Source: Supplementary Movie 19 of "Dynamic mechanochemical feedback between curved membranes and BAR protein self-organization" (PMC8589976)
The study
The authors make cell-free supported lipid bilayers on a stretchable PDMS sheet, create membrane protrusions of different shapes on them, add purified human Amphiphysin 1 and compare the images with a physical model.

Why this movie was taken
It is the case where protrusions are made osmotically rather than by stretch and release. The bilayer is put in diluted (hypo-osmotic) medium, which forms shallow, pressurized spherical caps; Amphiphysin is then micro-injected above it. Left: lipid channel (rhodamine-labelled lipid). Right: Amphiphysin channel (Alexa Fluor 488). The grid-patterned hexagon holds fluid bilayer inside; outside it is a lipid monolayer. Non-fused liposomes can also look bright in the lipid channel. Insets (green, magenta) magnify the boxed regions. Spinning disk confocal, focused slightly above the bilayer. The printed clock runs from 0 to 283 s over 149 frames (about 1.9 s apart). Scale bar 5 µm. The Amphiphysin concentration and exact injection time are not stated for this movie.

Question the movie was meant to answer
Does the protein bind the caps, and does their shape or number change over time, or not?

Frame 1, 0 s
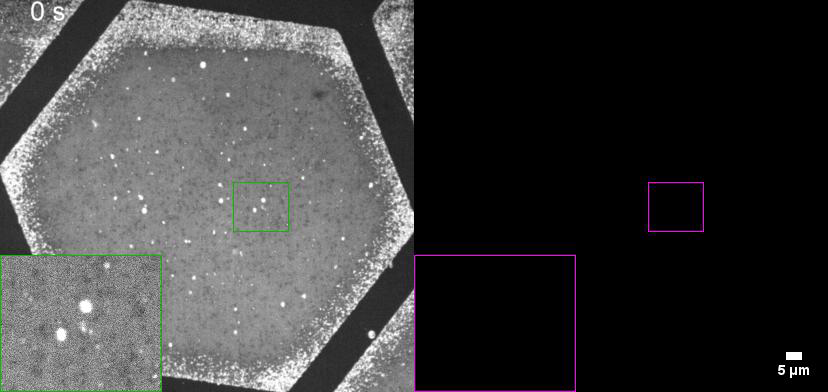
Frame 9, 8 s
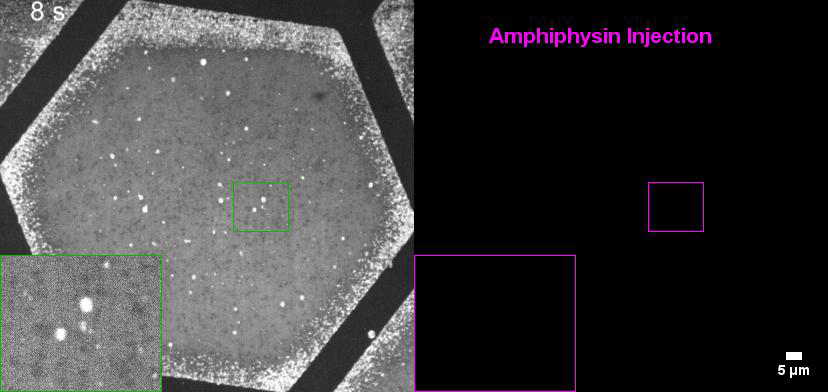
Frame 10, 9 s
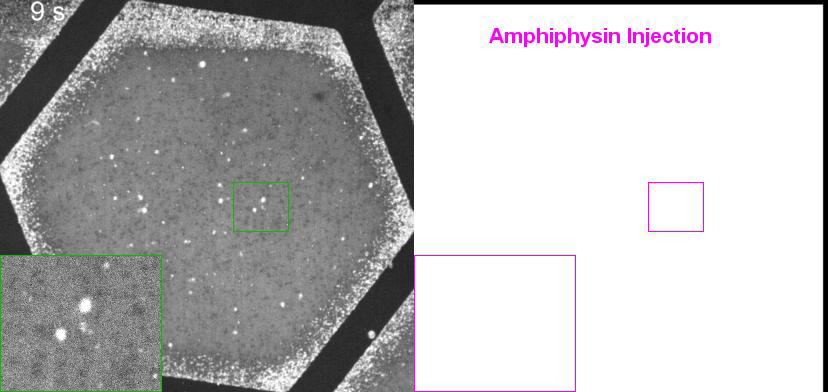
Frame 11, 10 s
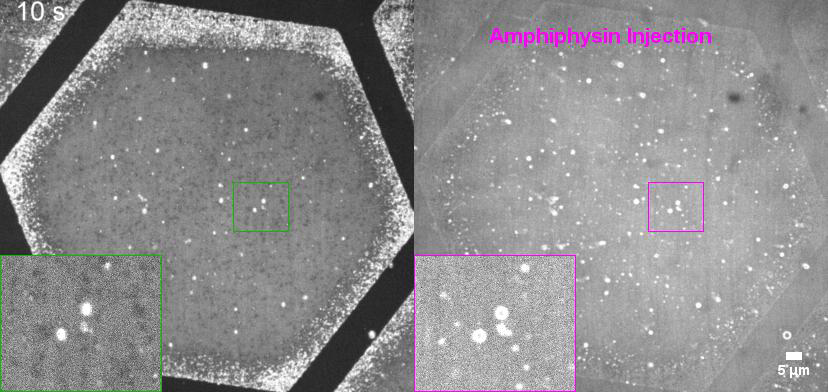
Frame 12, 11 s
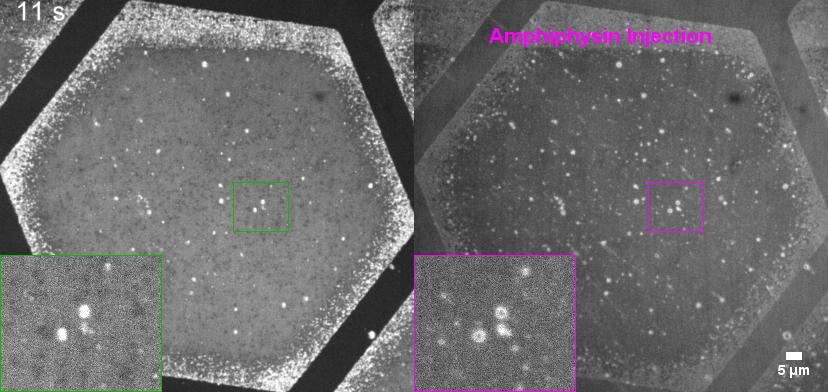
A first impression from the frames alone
The prominent 'caps' look filled in lipid but hollow in protein, as the bar body does, so they may be liposomes. Seen: Amphiphysin shows rings with dark centres on both inset structures, while their lipid shows filled spots. A body outside the fluid bilayer, on a bar, shows the same filled-lipid, ringed-protein pattern. One inset structure also slid about 0.65 µm at 10-11 s. Inference: a single-membrane cap cut by one focal plane should give similar rings in both channels. A filled lipid core with an outer protein coat would also fit a multilamellar or nested liposome whose inner membranes protein cannot reach. Lipid display saturation or a different focus between channels could also fill the ring. This matters because the main no-reshaping result rests on these two structures.

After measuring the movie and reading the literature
Membrane caps look lipid-filled but protein-ringed
Both marked membrane bumps in this movie really do show a filled lipid spot inside a protein ring, but three similar bumps in a companion movie later broke open, so this look alone does not tell us whether they are leftover liposomes.

What would decide this, a z-stack, lipid FRAP or a measured focal offset between channels, cannot be had from these files. The look is established; its cause is not.

The reader saw that the two bodies presented as osmotic caps look like solid lipid spots in a hollow protein coat. That is real in 2 of 2. Most lipid frames are display-clipped, but frames 36-39 are not, and there lipid is highest at the centre while protein falls to 0.55 and 0.61 of its rim. The body on the grid bar is also filled in lipid in unclipped frames, with a shallower protein dip. One of the two inset bodies slid about 0.6 µm between frames 10 and 12, then stopped.

Does this make them liposomes? It does not decide. In Movie 20, the other cap movie, 3 of 3 ringed inset bodies show near-filled lipid (0.95-1.00) with protein centres of 0.22, 0.11 and 0.55. All three later break: one opens to a crescent by frame 56, two become patches by frames 90 and 118. So bodies with this look can behave like burstable shells. The two bodies in the present movie never burst, so this is carried over by resemblance. Liposomes here were extruded through 0.05 µm pores, so an untouched one would not give a ring about 0.9 µm across; a fused one could.

Why is the lipid filled? Optics is favoured at about 45%: lipid spots are stretched, the channels are offset, and faint lipid rings appear in some images. Against it, 5 of 5 structures need more blur than the median small lipid spot. Inner membrane (25%) fits the profiles, but its test on bursting is mixed: lipid fell in 2 of 3, and protein rose clearly in only one, and only against one reference; the right-hand body barely changed. The rest is undecided.

Stretch-made buds in Movies 9 and 10 are filled in both channels, but are smaller, moving or clipped.

Fig. 3f shows the mismatch without comment in the passages read, and a referee already objected that single z slices cannot establish shape. Legend and response disagree on prior stretch. The closest other paper opened, PMC9961234, shows the general principle that inner lamellae are inaccessible. What remains new is a small measurement. The paper's result, no visible reshaping then bursting, is not overturned.

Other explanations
Extra inner membrane (nested or multilamellar vesicle, or cap holding lipid), about 25%. For: ring-plus-core fits all 5 lipid profiles well (core fraction 0.36-0.73); the bar body looks alike. Against or neutral (my ratios): if bursting exposed hidden membrane, protein should rise. Against the right-hand body, the lower-left body's lipid fell 0.70 to 0.48 and protein rose 0.71 to 0.95; but against a small reference spot its protein rose only 3.57 to 4.05, and the upper-left body's protein was flat (6.67, 6.40, then 6.98). The right-hand body, after bursting, kept its lipid (2.83 to 2.85) and gained little protein (4.26 to 4.66). Lipid fell in 2 of 3. Clipping of burst patches may hide some protein gain.
Ordinary single non-fused liposomes: weak; LUVs were extruded through 0.05 µm pores. Fused or aggregated vesicles remain possible.
Both causes together or another cause: about 30%.
Separate question of origin: stretch-made buds swollen by the shock. Legend says destretch then shock; the author response says no stretch. Not testable here.
Display clipping: rejected as the sole cause; it exaggerates the look in most frames.

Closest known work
PMC8589976 (source, opened): displays the same structures, and its review file raises the single-plane shape problem; the lipid-fill against protein-ring comparison is not made in passages read. PMC9961234 (opened, passages): lipid of inner lamellae is inaccessible to an outside reagent; differs in being bulk liposomes with dithionite, no BAR protein or supported bilayer. Left as new: only the unclipped measurement in 5 structures in two cap movies plus one bar body. Staykova et al. PRL 2013, cited for cap geometry, was not found in the search and not read. Searches in checks showed no other match by title or opening.

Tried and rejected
Display clipping as the sole cause: rejected in frames 36-39. First ring fit did not converge and was discarded; replaced by a grid search. Hidden membrane exposed on bursting: tested in 3 bodies, result depends on the reference and 1 of 3 shows almost no change. Buds as a ring control: lipid 1.0 in 6 of 6, protein 0.95-1.00, but smaller, moving or clipped, so not decisive. Neutravidin control gave no usable signal. Lipid/protein ratio as a liposome marker: not decisive, because size and curvature also change it. Crosstalk was not tested.

